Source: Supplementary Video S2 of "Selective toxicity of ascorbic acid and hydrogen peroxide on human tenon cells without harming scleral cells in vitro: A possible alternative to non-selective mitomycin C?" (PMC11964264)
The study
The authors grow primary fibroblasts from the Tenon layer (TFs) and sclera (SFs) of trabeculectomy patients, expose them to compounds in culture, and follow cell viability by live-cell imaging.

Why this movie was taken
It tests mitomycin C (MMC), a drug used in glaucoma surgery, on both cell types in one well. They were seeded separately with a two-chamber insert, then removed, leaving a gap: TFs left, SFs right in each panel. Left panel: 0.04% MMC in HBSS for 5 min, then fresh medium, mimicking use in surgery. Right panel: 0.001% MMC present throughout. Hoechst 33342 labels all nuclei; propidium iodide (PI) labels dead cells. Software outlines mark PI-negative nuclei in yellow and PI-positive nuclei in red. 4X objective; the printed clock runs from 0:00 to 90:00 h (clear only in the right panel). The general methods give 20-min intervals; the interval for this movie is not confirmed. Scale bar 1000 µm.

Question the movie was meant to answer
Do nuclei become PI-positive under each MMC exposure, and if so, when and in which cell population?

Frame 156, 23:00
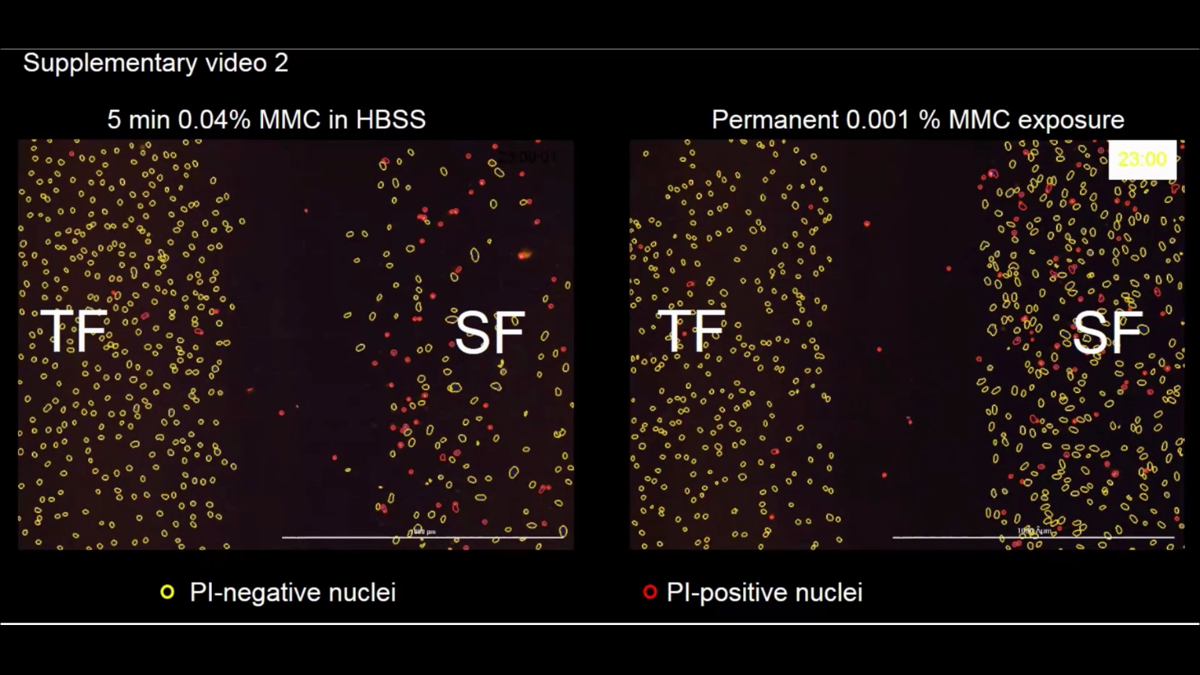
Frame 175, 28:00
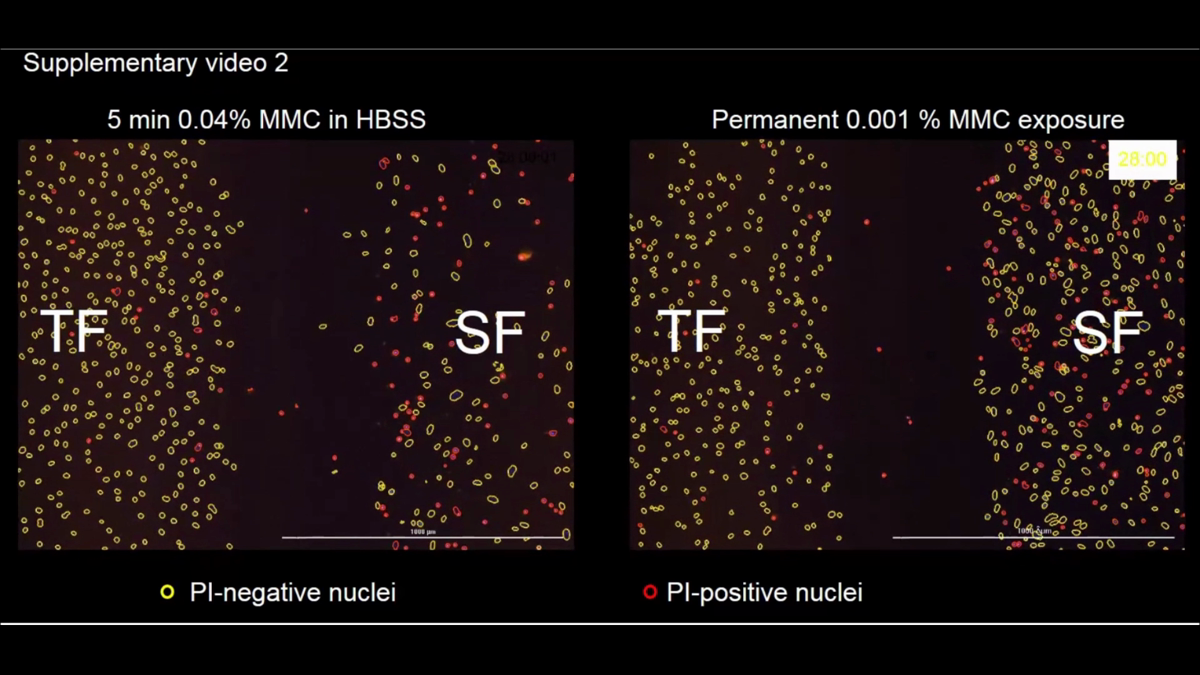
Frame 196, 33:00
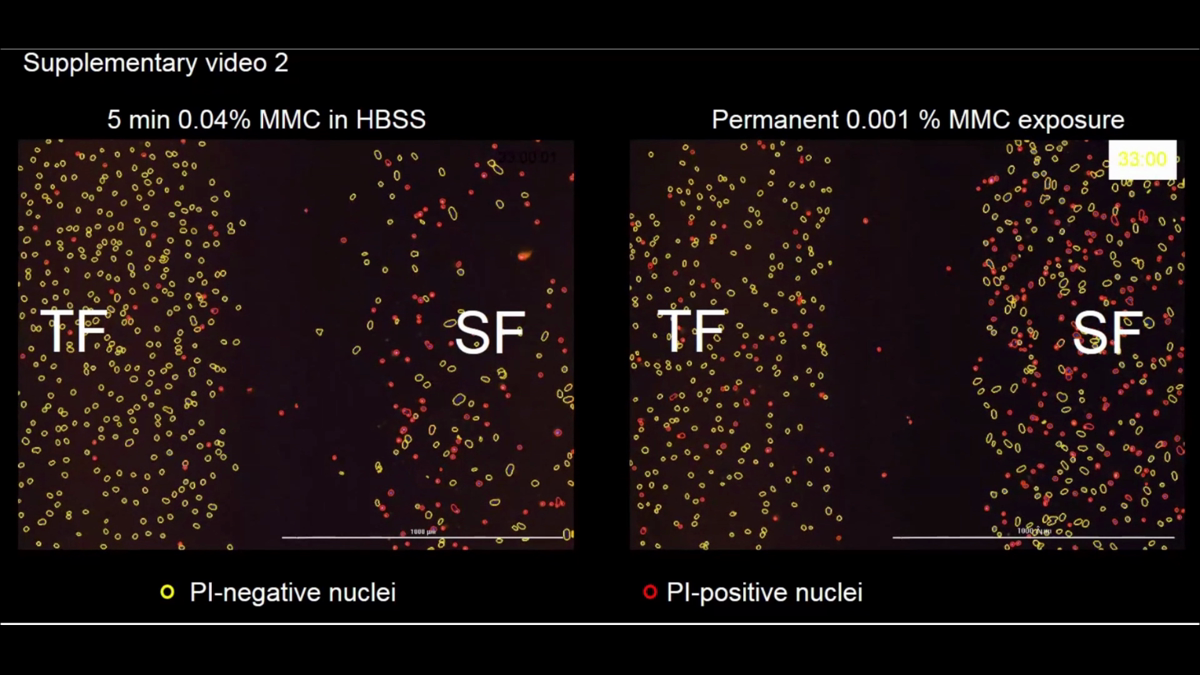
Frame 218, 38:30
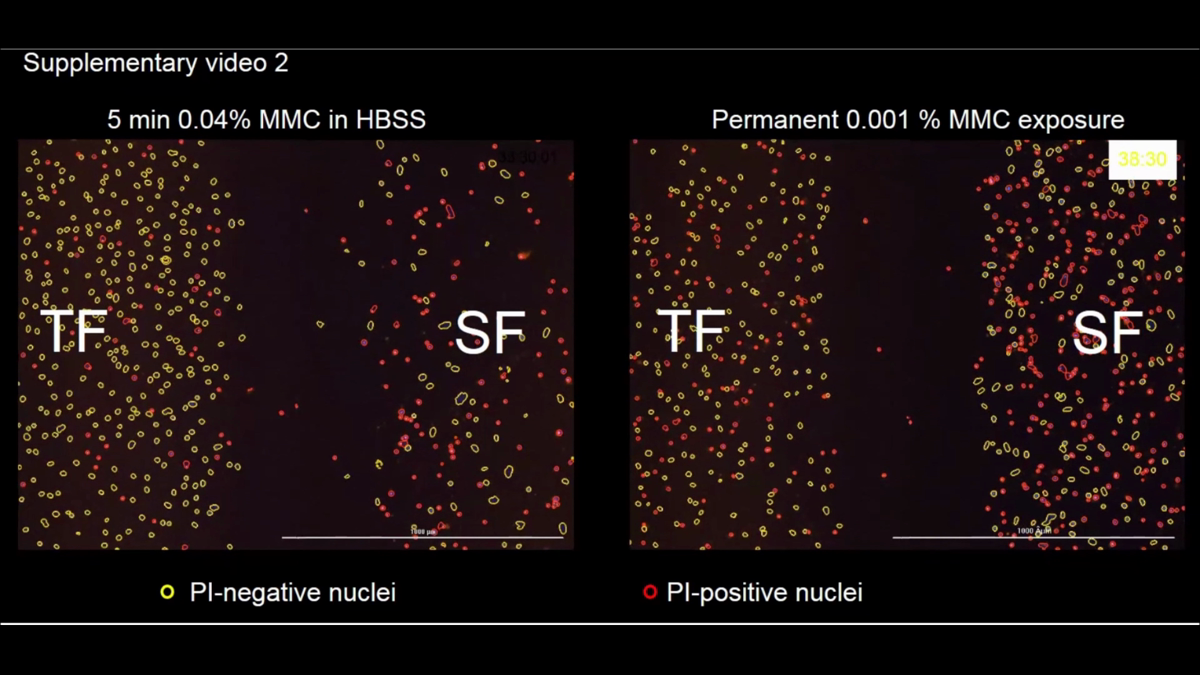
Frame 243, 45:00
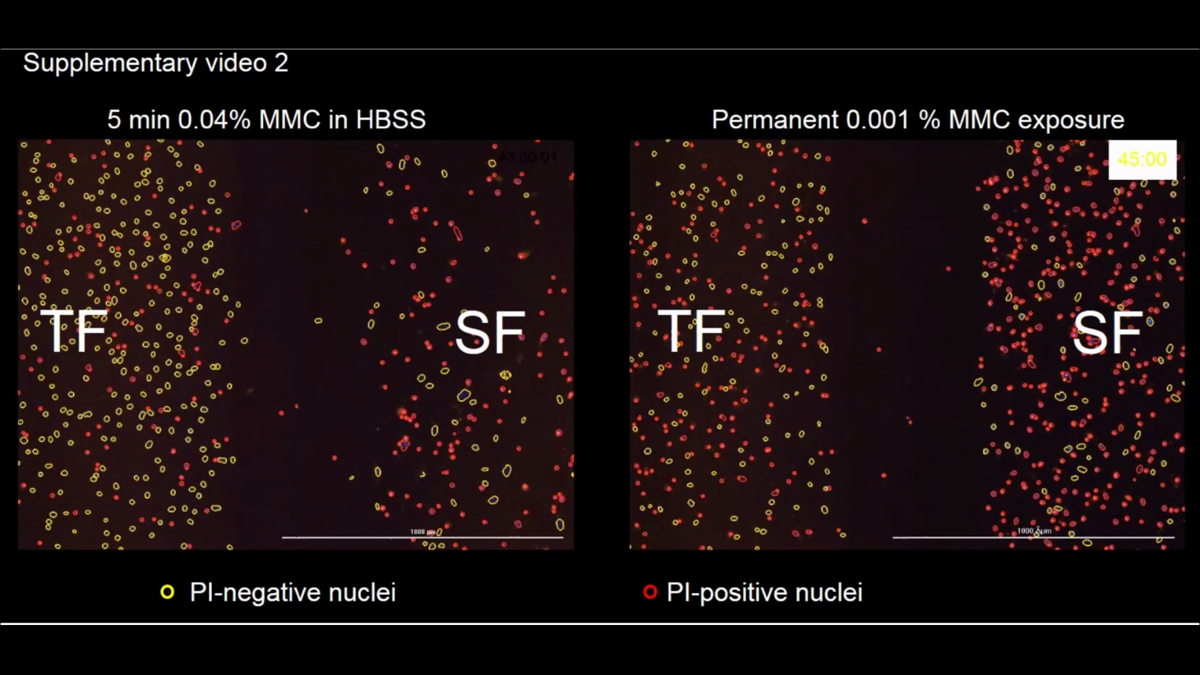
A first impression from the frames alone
Exposure mode shifts TF death time strongly but barely shifts SF half-time. SFs become half PI-positive at about 34:00 after the pulse and 35:30 under permanent MMC, whereas TFs do so at about 58:00 and 44:30. MMC needs reductive activation (established knowledge), so SFs might activate it faster or repair less and receive a near-saturating early dose, while TFs accumulate damage under continuous drug. Greater SF fragility or the different SF densities could also produce the pattern.

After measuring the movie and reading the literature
Brief versus constant mitomycin: matching scleral half-times
In this movie Tenon cells reach half dead about 13 hours later after a brief strong mitomycin pulse than under constant weak drug, while scleral cells do so at about 35 hours both ways although their deaths start earlier after the pulse, and the paper already prints these half-times.

The first reader saw that the way mitomycin C is given moves Tenon fibroblast (TF) half-time strongly and scleral fibroblast (SF) half-time hardly at all. The pixels agree. With outlines segmented through the movie and the two clocks checked, TFs are half PI-positive at 57.3 h after the pulse and 44.0 h under permanent drug; SFs at 34.8 h in both. The result survives three fixed denominators. There is one well per mode, so the intervals describe spread within a well.

The tests needed for a mechanism are missing: pulse length, density-matched wells, drug activation and repair. The cause is therefore untested.

An equal half-time does not mean SFs ignore exposure mode. At 19.5 h, 37/152 SFs are PI-positive after the pulse against 32/335 under permanent drug, a start 6-8 h earlier at 10-20% dead under every denominator and at matched local spacing. I first also read a 10 h slower finish after the pulse. That came out against me: by fixed denominators the interval at 80% dead includes zero. It remains only as a suggestion from the published curves.

The paper already prints the observation: LT50 74 h and 35.5 h for TF and SF after the pulse, 48 h and 34 h under permanent 0.001%. Movie pulse TFs die well ahead of the published mean, so the size of the TF shift is uncertain. By eye, the mean SF curves in Fig 1e and 1f cross near 30-35 h; I found no comment on it.

The proposed near-saturating SF dose does not fit. Halving the pulse leaves only about 29% of SFs dead at 90 h, and successive halvings of permanent drug move SF LT50 from 34 to 50.5 to 64 h, against 48, 60 and 68.5 h for TFs. General fragility is unlikely: SFs without MMC stay about 5-12% PI-positive, and ascorbic acid in Video S5 leaves 25/378 SFs but 300/309 TFs PI-positive, though high peroxide does kill SFs.

The simplest account, inferred, is greater SF sensitivity plus two doses that happen to match at half dead. By nominal concentration x time, permanent drug passes the pulse's total at about 3.3 h. Cell lines are known to differ in their response to mitomycin concentration x time and fibroblast strains in its activation. What is left as new is a small remark on curve shape.

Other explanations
1. Near-saturating early dose in SFs (first reader): contradicted by SF dose dependence; about 5%. The separate idea that SFs activate more drug or repair less is untested; two skin fibroblast strains do differ 6-7 fold in aerobic MMC resistance, attributed in part to activation.
2. General SF fragility: SFs without MMC are about 0.05 (HBSS) and 0.12 (no MMC, 90 h) PI+. In S5, ascorbic acid left 300/309 TFs but 25/378 SFs PI+. Against that, 600 uM H2O2 kills most SFs, so they are not generally robust. About 5%.
3. Density: pulse SFs number about half of permanent SFs (161 against 333). Local spacing does not predict death and the early difference holds at matched spacing, but whole-well density is untested. About 10%.
4. Counting or clock artefact for the half-times: about 2%.
5. Donor or well variation: movie pulse TFs (57 h) are well ahead of the published mean (74 h), so the size of the TF shift is not a firm number. About 13%.

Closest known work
Nearest: PMC11964264 (opened, source) has the same cells, doses and half-times. Left as new: only the remark that SF curves with equal LT50 start at different times.
PMC2001588 (opened): two ovarian cancer lines, MMC concentration and time varied; survival follows log concentration x time, more clearly in one line. Same: cell types differ in how exposure matters. Differs: colony survival, tumour cells, no death timing.
PMC2247063 (first part read): two human skin fibroblast strains differ 6-7 fold in aerobic MMC resistance. Differs: 1 h exposure, no timing.
PMC3606443 (passages read): 0.4 mg/mL MMC for 5 min causes apoptosis in human fibroblasts; one cell type, no permanent arm.
PMC7310836 (passages read): dose-dependent MMC toxicity in Tenon fibroblasts at 24-48 h; no SFs.

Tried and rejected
- My first report said pulse SF killing ends about 10 h later. Fixed denominators do not support that firmly, so it is withdrawn as a movie result.
- First batch count returned nothing; rerun.
- Edge or density dependence within a population: small, largest in permanent TF (gap edge 0.40, elsewhere 0.53); not pursued.
- Strict colour threshold rejected: it drops faint yellow outlines.
- S6 SF counts discarded: outlines there are cyan and are missed.
- Searches for SF MMC timing or mode comparison found only the source paper.

